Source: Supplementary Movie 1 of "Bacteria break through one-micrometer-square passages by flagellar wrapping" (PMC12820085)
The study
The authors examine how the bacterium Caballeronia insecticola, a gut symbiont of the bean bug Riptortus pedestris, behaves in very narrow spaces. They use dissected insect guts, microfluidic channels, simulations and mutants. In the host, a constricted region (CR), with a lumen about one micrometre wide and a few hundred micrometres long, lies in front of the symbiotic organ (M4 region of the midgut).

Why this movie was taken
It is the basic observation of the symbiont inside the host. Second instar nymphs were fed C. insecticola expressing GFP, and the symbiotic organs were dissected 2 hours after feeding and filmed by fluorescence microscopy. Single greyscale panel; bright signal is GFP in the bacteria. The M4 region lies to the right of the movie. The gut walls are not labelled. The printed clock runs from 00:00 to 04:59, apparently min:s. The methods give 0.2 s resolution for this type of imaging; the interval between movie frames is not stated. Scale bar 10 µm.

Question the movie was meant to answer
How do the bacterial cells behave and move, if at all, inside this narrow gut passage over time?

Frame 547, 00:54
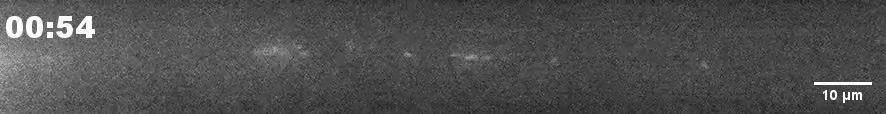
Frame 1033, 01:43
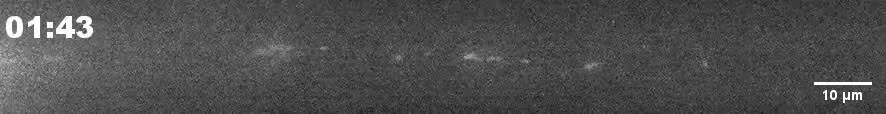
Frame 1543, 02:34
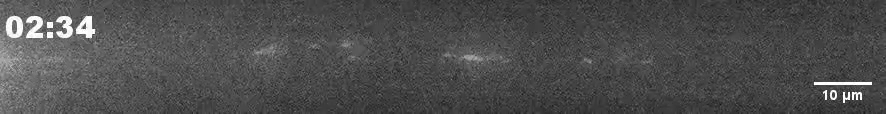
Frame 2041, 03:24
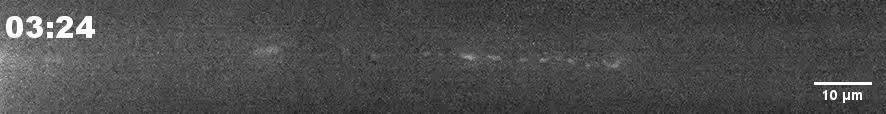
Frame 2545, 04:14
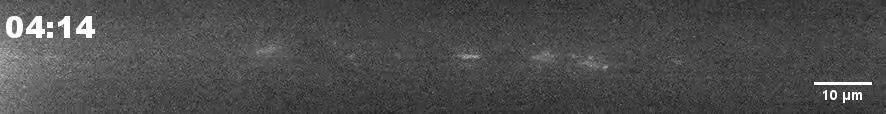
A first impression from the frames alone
Different cells repeatedly stop at the same fixed places in the duct, beyond the two named clusters. Seen: a signal stops about 5 µm behind the original M4-nearest site at 01:59. A parked signal occupies almost the same place from 03:59 to 04:59. Another site about 5 µm farther back holds signal from 02:17 to 03:08, is empty at 03:16, and is occupied again at 03:51-03:59. A spot about 13 µm ahead of the rear cluster is occupied in most sampled frames from 00:08, so the small cluster called newly seen at 02:34 was an old site. Inference: stops are set partly by the duct (narrowings, folds, sticky wall or mucus plugs) and not only by each cell's motor state. A fixed trap map could set the transit time toward M4.

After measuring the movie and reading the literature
Parked gut bacteria may reuse stopping places
In one dissected bean-bug gut, symbiont bacteria park for 5-115 s between runs and three places are refilled, but at none of the three could we prove by tracking that a different cell came back, and over all the stops places coincide no more often than chance would give.

The test that decides this finding came out against it, so that comes first. If the duct fixed where bacteria stop, stops by many cells should pile up at a few positions. Counting each continuous stay once, the 16 front-zone stops of 6 s or more gave 8 pairs within 4 px, against about 6.5 expected by chance (p=0.30). The test would catch a duct where every stop uses one of five sites, but has only 0.46 power for two real sites. A few niches are possible; a map is not shown. Staining, beads and repeat guts cannot be run here.

What is seen is sound. The kymograph shows cells shuttling between two clusters and parking elsewhere for 5-115 s. All three reused places named by the reader were refilled (3 of 3). The place 13 µm ahead of the rear cluster was occupied 79% of the time, so it was indeed an old site, although its third visitor lay 2 µm to the side.

Whether different cells used them is less sure: proven at 0 of 3 places, probable at 2 of 3. About 5 µm behind the front cell, three stays (39-45, 118-130 and 233-300 s) began within 0.4 µm of each other. The first visitor was short, the last long and dim, and the first coexisted with the parked front cell. But a newcomer met that front cell at 114 s, and two spots then separated, so which one made the second visit is unknown; later a crowd at 192-219 s breaks the tracks again. At the next site back, the two occupants match in shape and sit within 0.1 µm, probably one cell returning.

Other measurements also speak against plugs. At 27-28.5 s a cell reached the parked front cell and one went on toward M4 while the site stayed occupied. Some parked cells crept up to 0.8 µm. Wild-type cells also paused in straight channels, 47 of 134 mobile tracks, though debris there makes this an imperfect control. The only other gut movie is too brief.

The paper reports back-and-forth motion, and its Fig 1e shows pauses of roughly 10-25 s, but all tracks start at zero, so stop position is lost. Fig S5 gives displacement and MSD only. The nearest paper I opened shows bacteria stopping in mucus for 12-40 s; trapping in gels and pores is also known.

Verdict: accurate sightings and real refilling of places in one gut. Shared use is probable at two places. The cause is untested.

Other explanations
Not exclusive; rivals 1-3 can act together.
1. Duct-set traps that govern transit (the reader's view): about 20%. For: 2 of 3 named places probably held different cells. Against: no excess of co-located stops; x704 held for one long stay only; creep of 0.6-0.8 µm; at 27-28.5 s another cell reached the one parked at x704 and a cell went on to about x750 while a spot stayed at x704. Either it passed or the two exchanged places; in neither case was the lumen plugged. Exchange would favour a site, passing would not.
2. Same cell leaving and returning: about 70% for x649 by shape; less likely but not excluded by tracking at x671 and x350.
3. Motor state or transient surface attachment of the cell alone: about 50% as a main contributor. For: S3 cells also park. Against: those channels hold debris and clusters, so they are not a clean control. Not tested.
4. Mucus tunnels or cell-to-cell contact: about 15%. A cell arriving at x704 at 114 s coincided with the parked cell's release after 114 s, as arriving cells do in mucus; n=1, and the 27-28.5 s encounter left x704 occupied.
5. Artefact (hot pixels, drift, duplicate frames): under 3%. Texture shift under 0.5 px, though that texture may be partly camera pattern.

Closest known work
Nearest opened: PMC6609767. Bacteria in cervical mucus stop at shallow or obstructed places, on average 12 s and up to 40 s, until newly arriving cells trigger motion; same dwell scale, but a mucus film, not an insect gut duct.
PMC12820085 (opened): the source; same movie, back-and-forth motion and pauses, no position-resolved stops.
PMC6502825 (opened): E. coli hop and are trapped at tight or tortuous spots in porous media in vitro.
PMC12205082 (opened): wrapping-capable P. putida, immobile episodes in agar, mean dwell 2-4 s.
PMC13689054 (opened): C. insecticola chemotaxis and localisation near the CR; population imaging, lumen 'a few micrometers'.
PMC7251207 (opened): squid bottleneck as gatekeeper; no single-cell stop map in the passages read.
Abstracts only: PMC13188907, PMC7214458. Ohbayashi 2015 PNAS: reference only, not opened.
Left as new: only the in-host observation that places in this duct are refilled, without proof that the duct sets them.

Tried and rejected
My earlier claim that three different cells certainly used x671: rejected. Frame-by-frame montages show the x704 cell meeting a newcomer at 114-115 s and a crowd at 192-219 s, so identity breaks twice.
First clustering test looked significant (uniform p about 0.002-0.01), but it counted pieces of the same stay separately; merging removed the effect. Against where moving cells spend time, the front zone showed no excess even before merging (p 0.36-0.89). Leaving out the probable same-cell return also gives no excess (p 0.31-0.41).
Tissue drift as cause of creep: inconclusive; texture shift under 0.5 px along the duct, but the middle cluster's left edge moves back about 5 px.
Movie S4 as a control: detector picked up channel texture. Gaussian fit at x634 failed because of movement.
Only every fifth frame was analysed, so swaps under 0.5 s cannot be excluded.

